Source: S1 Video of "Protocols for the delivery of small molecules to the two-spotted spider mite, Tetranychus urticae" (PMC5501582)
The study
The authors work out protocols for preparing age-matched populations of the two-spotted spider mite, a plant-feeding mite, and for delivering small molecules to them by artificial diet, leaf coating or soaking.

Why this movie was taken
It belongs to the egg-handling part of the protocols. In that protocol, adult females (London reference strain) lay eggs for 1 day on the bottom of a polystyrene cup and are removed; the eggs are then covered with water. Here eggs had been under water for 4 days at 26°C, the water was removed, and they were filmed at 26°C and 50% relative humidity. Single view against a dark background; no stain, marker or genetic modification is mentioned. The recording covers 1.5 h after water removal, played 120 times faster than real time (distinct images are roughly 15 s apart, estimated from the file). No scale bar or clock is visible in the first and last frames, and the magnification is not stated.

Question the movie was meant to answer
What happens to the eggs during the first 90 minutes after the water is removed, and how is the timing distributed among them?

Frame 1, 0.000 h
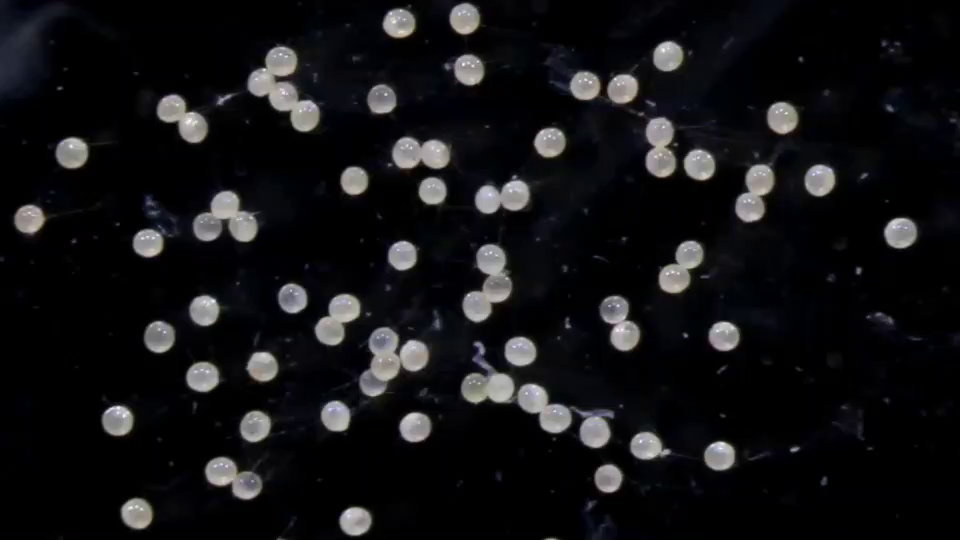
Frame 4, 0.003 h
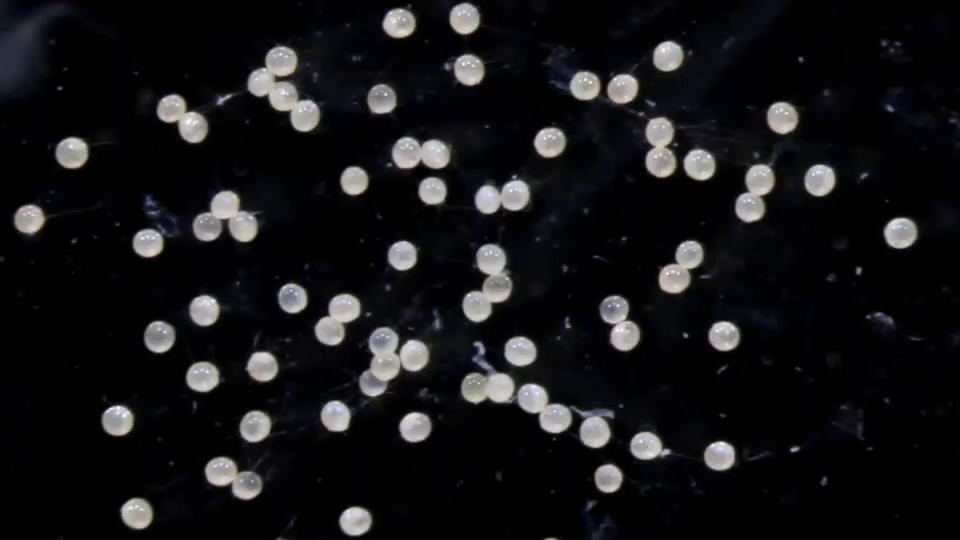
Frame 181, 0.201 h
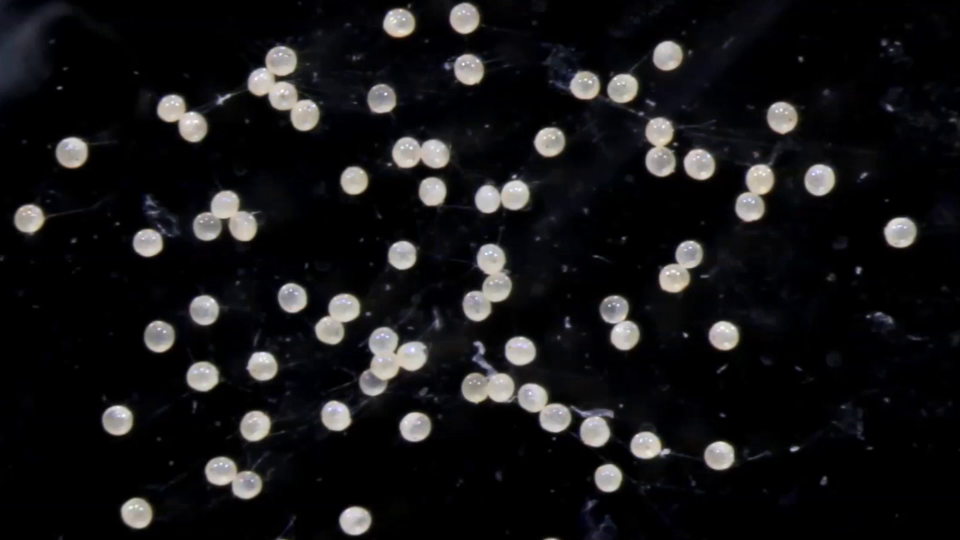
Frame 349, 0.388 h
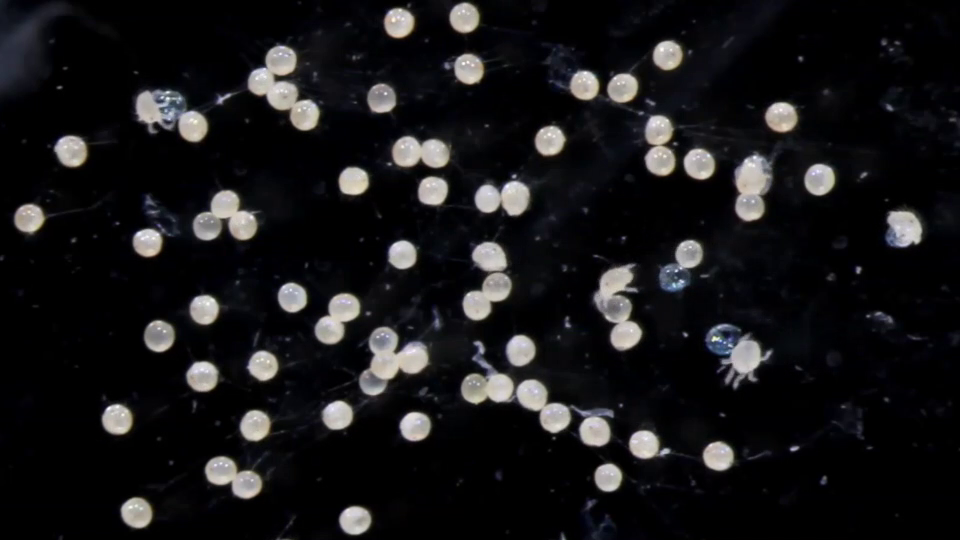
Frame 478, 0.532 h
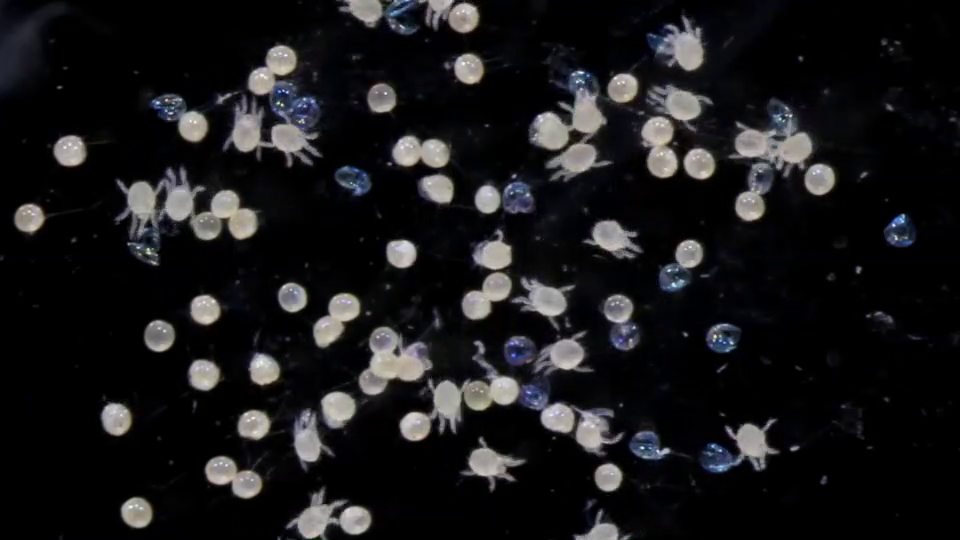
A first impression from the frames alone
A lag of about 20 min is followed by a burst of hatching, as if submersion parks embryos at a reversible pre-hatch checkpoint. Frames: all 71 eggs are closed at 0.000 h, the first larvae walk away at about 0.36 h, two shells are vacated at 0.388 h and about 19 at 0.532 h. Exits then slow. Age differences of up to 24 h alone would give a much flatter curve. Inference: finished larvae waited under water, and release needs a step lasting minutes (shell drying, oxygen rise or renewed movement). The lag shows that being in air is not itself an immediate trigger.

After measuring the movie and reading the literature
Drained mite eggs stir before hatching
Spider mite eggs kept under water for four days all stay closed for about 22 minutes after filming in air begins, then about two thirds hatch within 90 minutes; most early hatchers visibly stir inside the shell first, and the arrest under water is already the basis of the authors' method.

The decisive controls are missing: the movie has no eggs filmed under water and none that were never submerged. It can show when drained eggs hatch, not why.

The timing is as the first reader said. None of 71 eggs is vacated before 21.9 min of filming; 2 are by 23.3 min and 18 by 31.9 min. About 48 of 71 are vacated by 90 min, four of them judged by eye, in keeping with the paper's 73.2% at 3 h. The burst is milder than it looks: per remaining egg, the exit rate peaks at 24-36 min and then stays near 0.015-0.020 per min until 66 min.

The lag is not idle. At 13-19 min, before any larva has left, 16 of 18 early hatchers and 30 of 44 scored hatchers show raised movement, against 1 of 23 eggs that stay closed. In the ten minutes before exit 43 of 44 are above the 90th percentile of closed eggs. Pigment spots visibly shift in at least four eggs. The larva of this species is known to rotate and cut its shell before leaving, so part of the lag is probably hatching itself. The reader's conclusion that air is not an immediate trigger is therefore weak: stirring may begin within minutes, and the delay between draining and filming is unknown.

Several measurements limit this. Hatchers already differ at 3-8 min (AUC 0.84, against 0.92 at 13-19 min; 0.77 after dividing by own baseline), so texture or early movement contributes. Stirring lasts 10-18 min in 15 of 18 early eggs but in only 17 of 44 overall, and is longer in later eggs. I withdraw a fixed two-part programme.

A reversible arrest before or during hatching is well supported, but it is the paper's own point: 3.0% hatch submerged against 93.9% of controls, with recovery after draining, and the Discussion says eggs arrest hatching on submergence. It credits earlier work; Ubara and Osakabe 2015 could not be opened, only its citation confirmed.

The trigger is untested. Eggs are also held in water-saturated air and hatch almost fully in paraffin oil, which favours water loss over oxygen or simple covering, as inference. Neighbours do not hatch together. The moulting movie has a similar lag after humidity falls, with first changes at 8-12 min, but it warms too.

What is left as new is minute-scale timing in one movie, of low interest.

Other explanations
1) Age spread alone: 71 eggs over 24 h predict about 0.5 exits per 10 min; 18 occurred in 21.9-31.9 min, and controls of this age had hatched. Sole cause 0.03; it may explain the tail and the 23 unhatched. 
2) Drying or lower humidity as cue: for, 100% RH air is used for the same hold, and moulting is released by a humidity fall, though S2 also warms 18 to 26 C. Movie weak: exits slightly earlier on the right (rho -0.35, p 0.02, one of several uncorrected tests), no radius or contact effect. 0.6. 
3) Oxygen: against, the moist-air hold and near-complete hatching in paraffin oil, though oil may carry oxygen well. 0.2. 
4) Liquid mechanically stopping turning, as oil biopesticide does: against, hatching in paraffin oil. 0.15. 
5) Neighbour contagion: nearest-neighbour exit gaps 18.3 v 17.3 min shuffled, p 0.68. 0.03. 
6) Normal hatching time, identical in never-submerged eggs: not excluded; no control film.

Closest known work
Nearest opened: PMC5501582 (source) - same arrest and synchronized release, without minute-scale timing. PMC7645644 (opened) - same species; larva rotates and cuts the chorion before hatching (movies); eggs held at 100% RH for 4 days; almost all hatch in paraffin oil; no release timing after water in the passages read. Left as new: only minute-scale timing from one movie. Not opened, not found in PMC search: Ubara & Osakabe 2015, 'Suspension of egg hatching caused by high humidity and submergence in spider mites', citation confirmed; from memory it reports normal eyespots under water and hatching about 1-3 h after draining, which would anticipate the whole idea. PMC5507529 not opened.

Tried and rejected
A fixed 10-18 min hatching act, claimed in my first draft, is withdrawn: 17 of 44 eggs, and duration grows with exit time. First onset detector discarded for noise in textured eggs. 'Burst then slowdown' weakened by the per-egg rate. Contagion, radius and contact effects: none found; left-right gradient weak. My earlier '15-16 exits in ten minutes' corrected to 18. Eight literature searches found no open paper timing release from water by the minute.

